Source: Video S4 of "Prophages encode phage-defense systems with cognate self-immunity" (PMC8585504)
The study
The authors ask what BstA does in bacteria when other phages infect them, using plaque assays, genetics, DNA blots and live microscopy.

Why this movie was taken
To follow BstA and the DNA of an infecting phage in the same living cells. The cells are S. Typhimurium D23580, strain SVO251, cured of all prophages and of two natural plasmids. They make BstA-sfGFP constitutively (green) and ParB-mCherry from an arabinose-induced plasmid (red). ParB oligomerizes on parS DNA sites; the phage, P22 Δpid::parS-aph, carries one parS site, so ParB-mCherry is the reporter for phage DNA. Cells sit in a microfluidic chamber under flowing medium; phage (10^8 PFU/mL) was flowed in after about 15 min of growth, but whether clock zero is before or at phage addition is not stated. Four stacked panels show one field: phase contrast, BstA-sfGFP, ParB-mCherry, composite. One frame every 2 min; printed clock (h:min) 00:00 to 02:30. No scale bar.

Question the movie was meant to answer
Where are BstA and the phage DNA in each cell over time, how do their positions relate, and what becomes of the cells?

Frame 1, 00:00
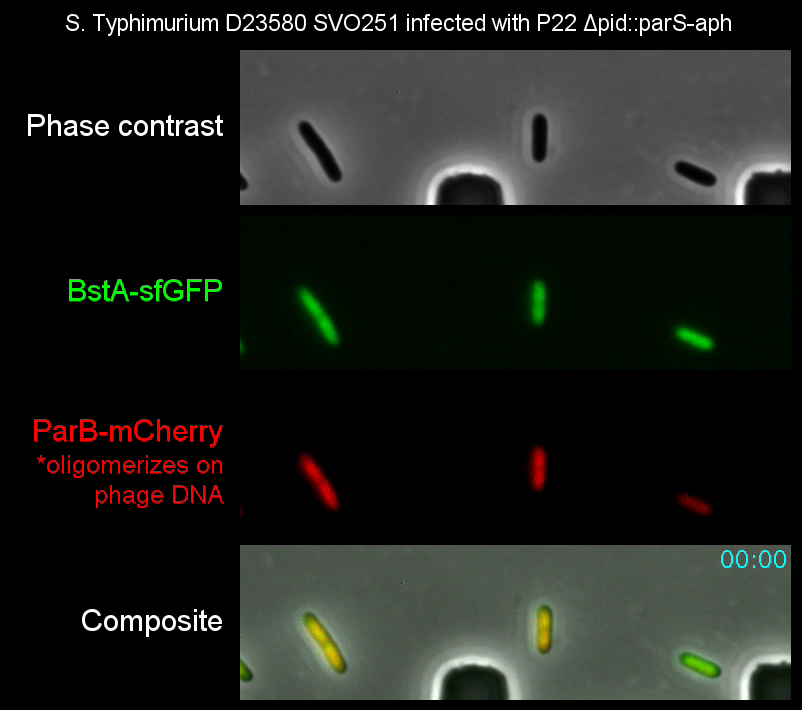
These Salmonella cells carry a prophage-derived protein, BstA, but no prophages of their own, so any response to P22 can be examined without resident phages interfering. P22 is known to attach to the O-antigen on the cell surface and inject linear double-stranded DNA, which circularizes and then either replicates toward lysis or establishes lysogeny. Here the incoming genome carries parS, so ParB-mCherry should gather from a dispersed pool into a focus wherever that DNA lies, and more or larger foci would suggest replication. The experiment asks whether BstA moves relative to that DNA, and whether the cells then grow, stall or burst.

For now the cells look uninfected or too early in infection to tell. Three whole rods, with a fourth cut off at the field edge, are phase-dark and intact, and the longest is probably nearer division. BstA fills each cytoplasm without a distinct focus, as expected if it is made constitutively and not concentrated at any site. ParB is also diffuse, so no phage DNA is detectable, though this cannot exclude phage already adsorbed outside. ParB is much weaker in one short cell, probably reflecting uneven arabinose induction or plasmid copy number, while its BstA level resembles its neighbours'. Overlap of two diffuse pools is not evidence of binding.

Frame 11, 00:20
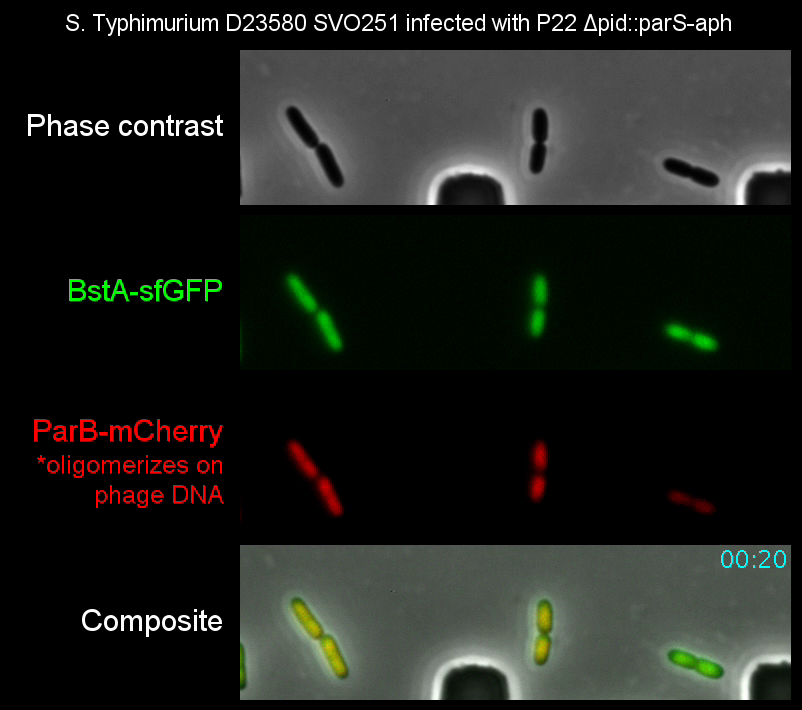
The Salmonella are still growing and dividing, so nothing yet suggests that infection has stopped the host cell cycle. Each of the three whole rods lengthens by roughly a third in 20 minutes, a rate that would double it in about 45 minutes. The longest pinches first, as expected from its head start, with a clear waist by about 00:10. The middle rod follows, and the short, ParB-poor one is constricted by 00:20. In enteric bacteria, FtsZ organizes this inward growth of the envelope at midcell. BstA and ParB both dip at the waist, most simply because little cytoplasm remains there. Whether the daughters' cytoplasms are fully separated cannot be judged.

BstA stays spread through both halves of each cell, and ParB forms no compact focus, so phage DNA remains undetected. Phage may not have arrived or injected yet, or the ParB-bound genome may be too faint to stand out from the diffuse pool. The short cell's low ParB persists in both halves, where a focus might be especially hard to see.

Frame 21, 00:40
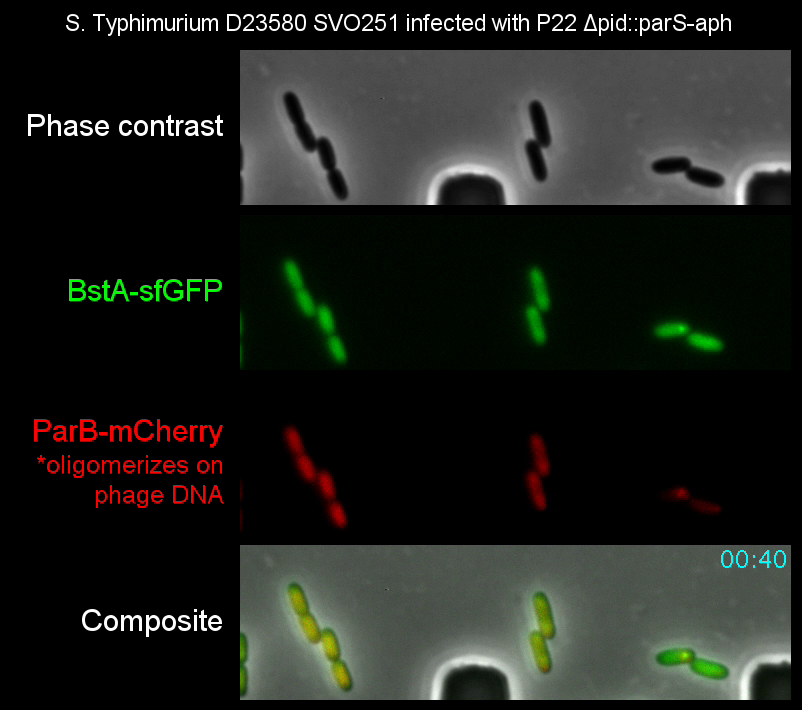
P22 DNA has probably become detectable in one Salmonella, and BstA gathers on it a few minutes later. In one daughter of the ParB-poor cell, ParB begins to concentrate near the new pole, beside the sister, at 00:36–00:38 while BstA there is still even; by 00:40 both form a focus at that spot. The lead is only 2–4 minutes and starts faint, but it suggests that BstA comes to phage DNA already present. Bleed-through is unlikely, because ParB moves first and stands out from its surroundings more strongly than BstA does. BstA may bind the phage DNA or proteins replicating it, but shared position alone cannot distinguish these, nor show that replication has begun. Contrary to my earlier concern, the sparse ParB pool probably helps this focus stand out.

The sister shows no clear focus, so phage DNA is detectable in only one daughter so far. The middle and ParB-poor pairs have slipped out of line, suggesting that their daughters have separated. The longest cell's daughters are each constricting again, making a chain of four. These cells still show diffuse BstA and ParB, so growth continues where phage DNA is undetected.

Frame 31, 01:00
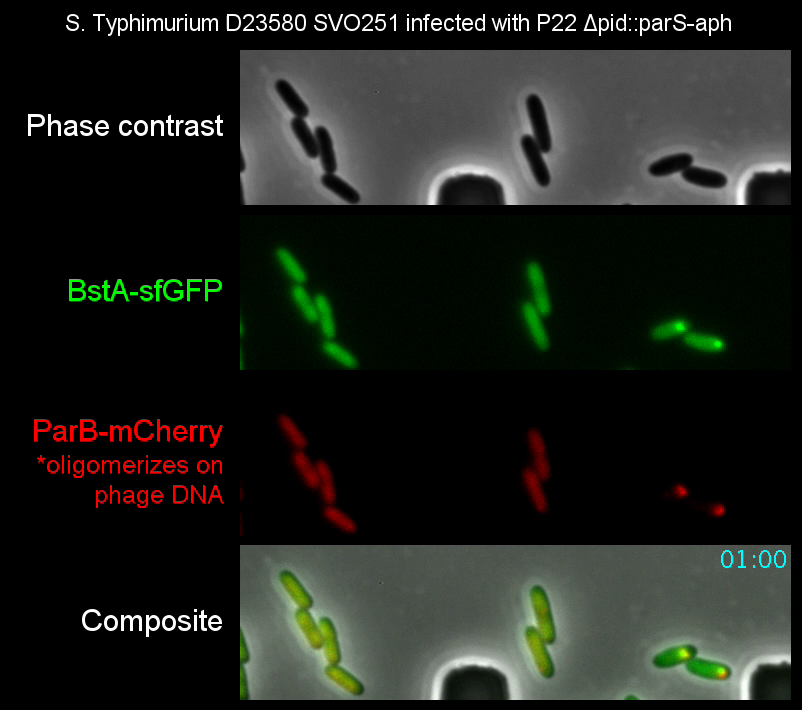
Both daughters of the ParB-poor Salmonella now probably carry P22 DNA, and BstA has gathered beside it in each. The sister forms ParB and BstA foci in the same frame, 00:42, at the pole away from its neighbour, so their order is unresolved there. The opposite-pole location favours a separate injection, though earlier undetected DNA is possible.

By 01:00 both ParB foci are bright and the surrounding cytoplasm is nearly dark, as expected if parS-bound DNA has recruited most of a small ParB pool. Replication could strengthen the foci, but so could further ParB loading on one genome. BstA remains partly diffuse, so only some of it is held there. A repeat of the pairing in a second cell strengthens the link between BstA and phage DNA without showing direct binding.

Infection seems to redirect growth rather than stop it. Since 00:40 the two infected cells lengthen by only about 13–19%, against 30–40% in focus-free neighbours, but they also become about 10% wider, so their area still rises by nearly a third. Neither forms a waist.

The neighbours' diffuse ParB dims, probably through growth dilution or bleaching, and the chain of four loosens into separate-looking rods.

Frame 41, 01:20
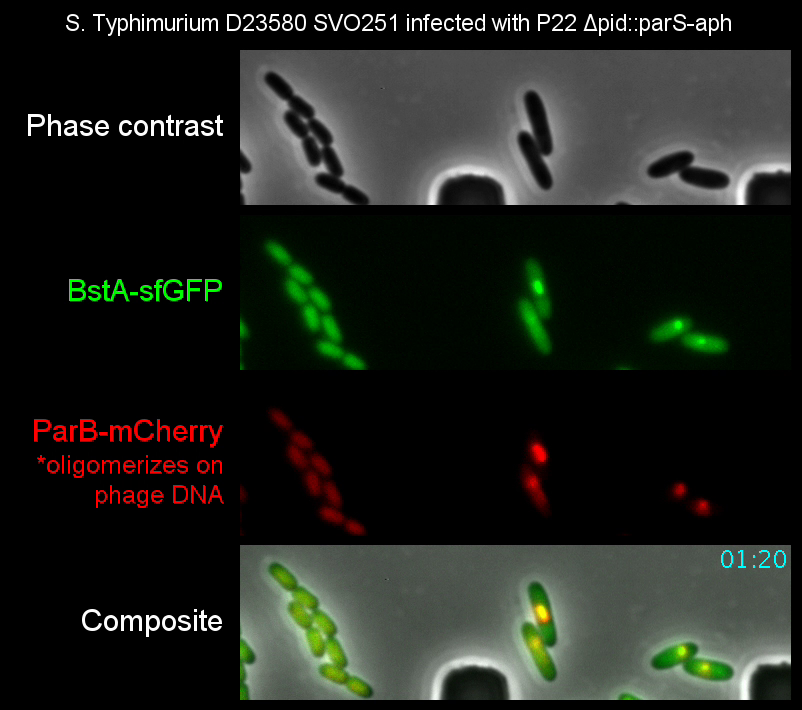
P22 DNA has probably entered a third Salmonella, and the order is clear: phage DNA becomes detectable first, and BstA gathers on it afterwards. In the upper daughter of the middle pair, ParB forms a focus by 01:02 while BstA is still diffuse; BstA remains flat at 01:04, is faintly concentrated there at 01:06 and strongly by 01:08. That lag of about four minutes suggests BstA responds to something that builds up after injection, perhaps replicating DNA or a phage protein, although BstA's bright background could hide early binding. The ParB focus enlarges as its diffuse pool empties, consistent with replication or further ParB loading. Its sister has a ParB focus by 01:20, with only slight BstA enrichment.

In one earlier-infected cell, the ParB focus leaves the pole for the cell interior around 01:06 and BstA travels with it, strengthening their physical association.

The focus-free chain of four constricts into eight, whereas neither infected pair forms a waist. The infected cells of the ParB-poor pair lengthen by 10% or less but keep widening, so division fails while some growth goes on. A phage division inhibitor could do this: the related phage lambda makes Kil, which blocks FtsZ ring assembly in E. coli (PMC3961180). Whether P22 or BstA is responsible here is unknown. None has burst.

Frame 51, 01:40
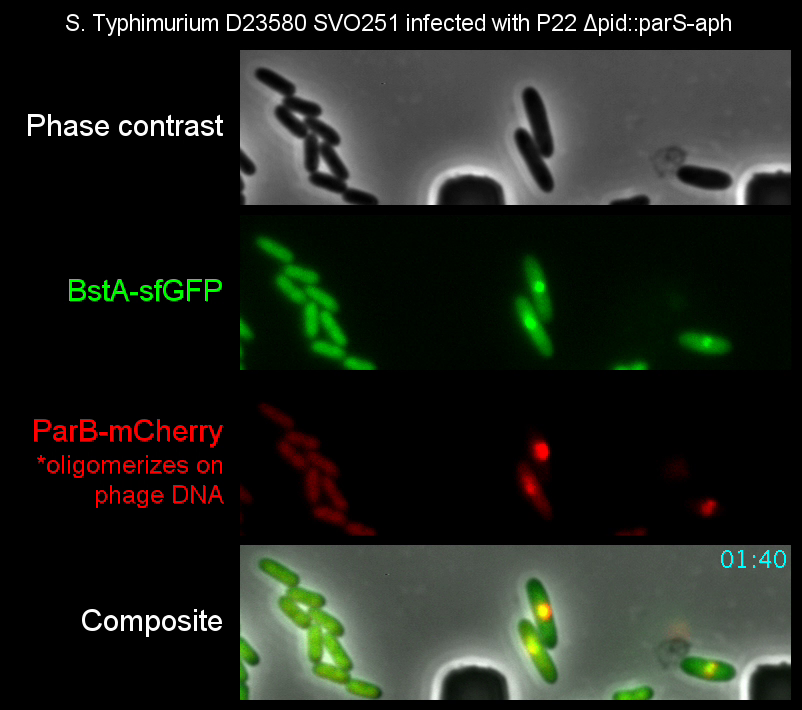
One infected Salmonella has lysed, the first death here. The first ParB-poor daughter to show P22 DNA is still intact and phase-dark at 01:30, but a pale ghost by 01:32, about 54 minutes after its ParB began to concentrate. Almost all its BstA is gone and only a faint ParB haze remains beside the ghost, so its cytoplasm spilled and the BstA–DNA focus dispersed. Such abrupt rupture suits P22's holin and endolysin breaching the envelope, but BstA-linked death could look similar, and lysis alone does not prove that phage progeny were released. BstA evidently did not save this cell.

Its ParB focus stayed compact up to 01:30. In LT2 cells infected by virulent P22, the ParB focus instead enlarges and spreads through the cytoplasm, then shrinks before lysis (PMC4697819). BstA may be limiting phage DNA here, though reporter and strain differ.

In the middle pair, the lower daughter's BstA forms a clear focus on its ParB focus by 01:24–01:26, repeating the DNA-first order. Its sister's ParB patch extends beyond the BstA focus, so BstA may mark only part of the phage DNA.

The three remaining infected cells are intact and undivided; the ParB-poor one has become distinctly wide. The eight focus-free cells elongate and separate.

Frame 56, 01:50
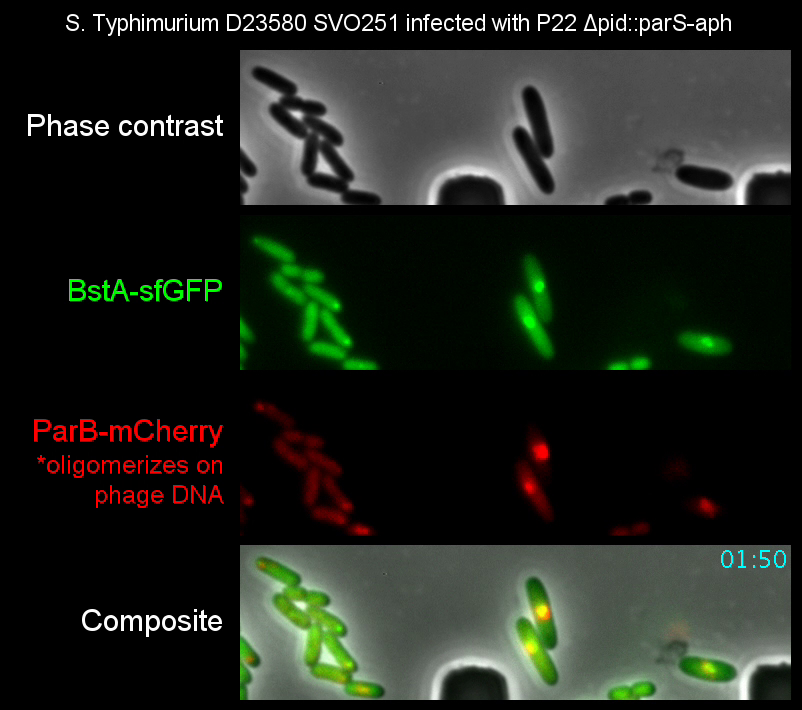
P22 DNA has probably now reached the lineage that had escaped, as foci appear in several of the eight Salmonella within minutes. The outermost cell gains a ParB focus at its free pole by 01:46, with only slight BstA enrichment there. One inner cell gains a polar BstA focus at 01:46–01:48 with little ParB, whereas another has coincident ParB and BstA foci at its pole by 01:50. The cell at the lower end of the chain shows ParB foci from 01:48 with BstA lagging, and a separate cell cut off by the field edge has a ParB focus by 01:50 with no BstA focus, both again fitting DNA first. A further cell shows faint spots of both. The visible order therefore varies between cells.

The near-synchrony, 14–18 minutes after the lysis, suggests a new wave of phage, perhaps progeny released by that cell or others outside the field. Continuing phage supply in the medium could do the same.

A cell without a clear focus forms a waist, so division continues there. The three earlier-infected cells remain intact and undivided, with BstA still on their phage DNA, and the ParB-poor one is still widening.

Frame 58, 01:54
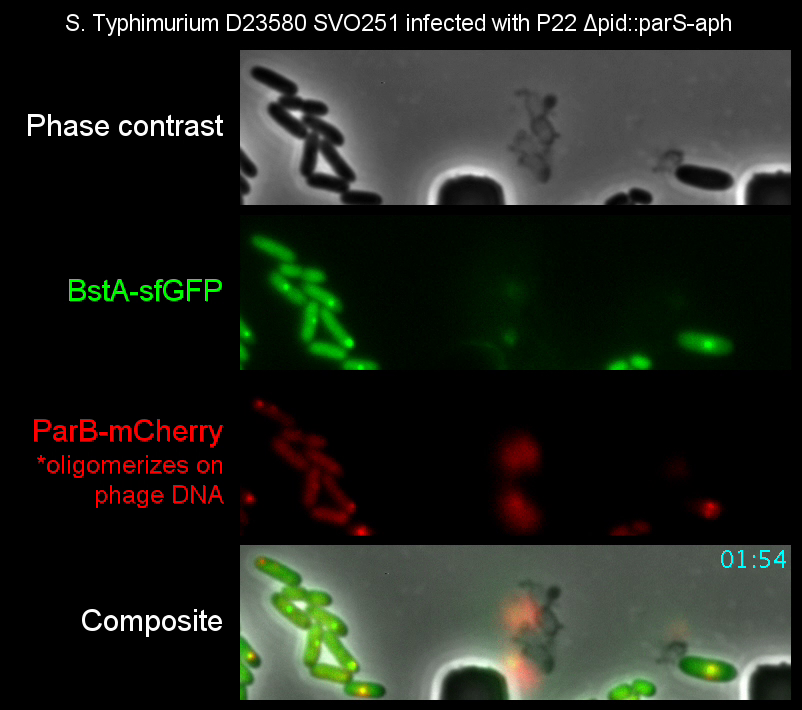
Both infected Salmonella of the middle pair lyse in quick succession: the upper is a ghost by 01:52 and the lower by 01:54, about 50 and 34 minutes after their ParB foci became clear. One ParB-poor cell, infected by 00:42, remains intact, so time since detection alone does not set lysis. The near-synchrony may be chance, or one rupture may have stressed its neighbour.

ParB persists as a broad cloud beside each ghost, probably because it stays on uncoiled, spilled phage DNA too bulky to wash away quickly. BstA nearly vanishes, leaving only a haze and a small remnant, so most of it was probably soluble or held reversibly. Progeny release remains unproven.

In the surviving lineage, the chain's lowest cell now gathers BstA at its ParB focus, and so does the cell at the field edge by 01:52, both repeating DNA first. Two other cells gain BstA spots with little or no ParB enrichment. In the outermost cell the ParB focus strengthens while its slight BstA enrichment fades, so phage DNA can be detectable there without much BstA.

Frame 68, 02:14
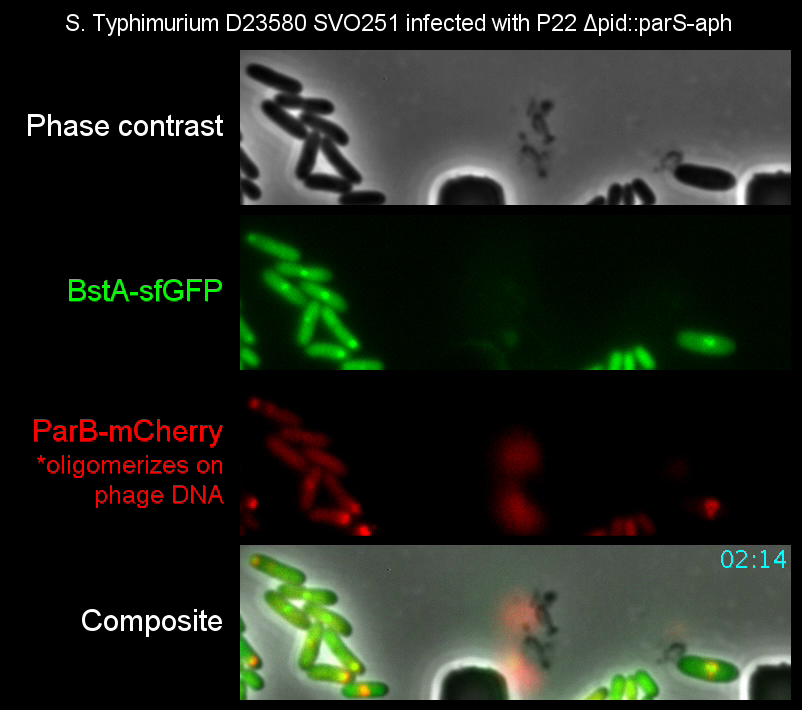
Infected Salmonella are now mostly slowed rather than bursting. No cell in view lyses during these 20 minutes, and the newly infected lineage adds only about 15% to its area, half its starting rate. Near the lower field edge, growing cells without compact foci push into view, so the medium evidently still supports growth.

Division is also abandoned in one cell. The cell that was forming a waist gains a BstA focus beside it at 02:00; by 02:14 the waist has relaxed, its cytoplasm looks continuous and the focus sits at the former waist.

Phage DNA keeps appearing or accumulating. The chain's second-lowest cell has coincident ParB and BstA foci near one end by 01:58, and its ParB strengthens. One inner cell shows BstA first, at 01:52–01:54, and a ParB focus there by 02:00. The outermost cell gains a second ParB focus around 02:02. Another cell keeps a BstA spot with little ParB.

The surviving ParB-poor cell remains intact 90 minutes after its focus appeared, about 40% wider than at infection. Its ParB and BstA foci fluctuate without spreading through the cell. BstA may be restraining replication, but without BstA-free cells this is a guess. P22 is also temperate, and a polar, non-lytic carrier state is known (PMC4697819), so some polar foci here may not be lytic infections.

The ParB clouds by the ghosts persist essentially undimmed, supporting retention on spilled DNA.

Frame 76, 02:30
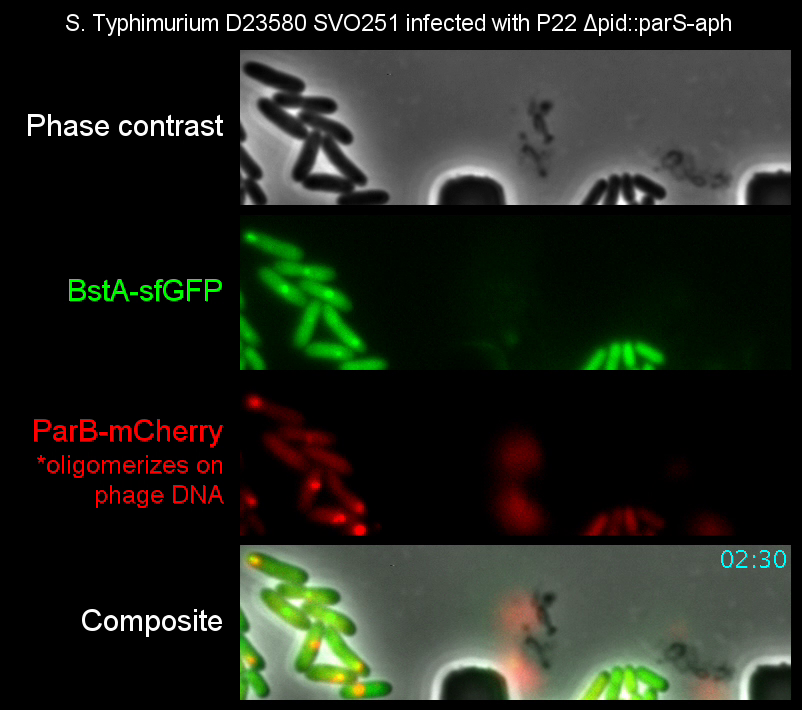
The last of the four early-infected Salmonella has now lysed, so its long survival was a delay rather than an escape. This ParB-poor cell is intact at 02:18 and a ghost by 02:20, about 98 minutes after its focus appeared. Its ParB focus was still confined up to the end, without the spread through the cytoplasm reported for lytic P22 in other work (PMC4697819). BstA vanishes while a faint ParB haze stays by the ghost, as with its neighbours.

In the later-infected lineage no cell bursts, and growth stays slow. The chain's second-lowest cell moves its ParB focus from near the pole to the cell interior at 02:22–02:24, and BstA moves with it, so the two are again physically associated. The outermost cell has two ParB foci near its free pole, each gathering BstA from about 02:18, and they merge by 02:30. In an inner cell, a ParB focus that was already present brightens strongly by 02:26–02:30 while BstA there is faint, so phage DNA can accumulate without matching BstA. Cells without compact foci at the lower edge keep growing into view.

BstA thus repeatedly joins phage DNA, yet all four early hosts die. That would suit abortive infection, in which infected cells die but few phage emerge, but progeny are not measured here and ordinary lysis remains possible.

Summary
BstA begins diffuse in growing, dividing Salmonella (00:00–00:36) and gathers into foci once P22 DNA becomes detectable by ParB. One daughter of the ParB-poor cell shows ParB gathering at 00:36–00:38 and BstA by 00:40; its sister gains both at 00:42. In the middle pair, ParB foci appear first (01:02 and 01:20) and BstA joins them minutes later, so BstA probably responds to replicating phage DNA or a phage protein rather than to injection itself. The infected cells do not divide again: the ParB-poor pair lengthens slowly but widens, the longest survivor by about 40%, so growth continues without division. All four lyse, at 01:32, 01:52, 01:54 and 02:20. BstA is largely lost each time, while ParB persists as a haze or cloud, probably on spilled DNA. From about 01:46, foci appear across the lineage that had escaped. Its growth falls to about half the starting rate and one waist relaxes (02:14), but none of its cells in view has burst by 02:30. Cells without compact foci at the lower edge keep growing, so the medium still supports growth.

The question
The movie answers this partly. Position is clear: BstA is diffuse without detectable phage DNA (00:00) and shares foci with it in all four early-infected cells (00:40–01:40). Focus pairs also move together, around 01:06 and 02:22–02:24. DNA-first order is seen in the middle pair, one ParB-poor daughter (briefly), the chain's lowest cell and the field-edge cell, but several later cells show BstA first or with little ParB (01:48–02:00). Early fate is also clear: division stops, then lysis (01:32–02:20). The later lineage's fate is open at 02:30, and lysogeny or a carrier state is possible because P22 is temperate. Direct binding, blocked replication and progeny release are not shown. In the study's companion movies, which use virulent P22, cells lyse with or without BstA, but infection spreads to neighbours only without it. Lysis here therefore need not be BstA's doing.

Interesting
1. Several later-infected cells hold BstA spots with little ParB enrichment (01:48–02:30), and in one a ParB focus follows the BstA (01:54–02:00). BstA may mark DNA poorly loaded with ParB, DNA lacking parS, or another structure. Free ParB could hide weak foci, but neighbours with similar diffuse ParB show clear ones. The spots are clear; their cause is uncertain. Lower ParB expression, and infection with parS-free phage or phage-free controls, would separate these.

2. Lysis comes about 34 to 98 minutes after detection, and in the slowest cell the ParB focus never spreads through the cell. In LT2 cells infected by virulent P22, the ParB focus spreads through the cytoplasm before lysis (PMC4697819). BstA may confine or limit phage DNA, or strain, phage and reporter may explain the difference. The spread in timing is real, but four cells are few. Single-cell ParB area and lysis timing with and without BstA, at controlled dose, would test this.

3. Foci appear in several cells of one lineage 14–18 minutes after the first lysis. They could reflect progeny from that cell, phage from elsewhere, or continuing supply in the medium. The companion movie, where lysed BstA cells start no spreading infection, weighs against progeny. I am moderately sure of the clustering, not its source. Stopping phage inflow after a short pulse, and assaying the outflow for plaque-forming phage, would distinguish these and help test abortive infection.

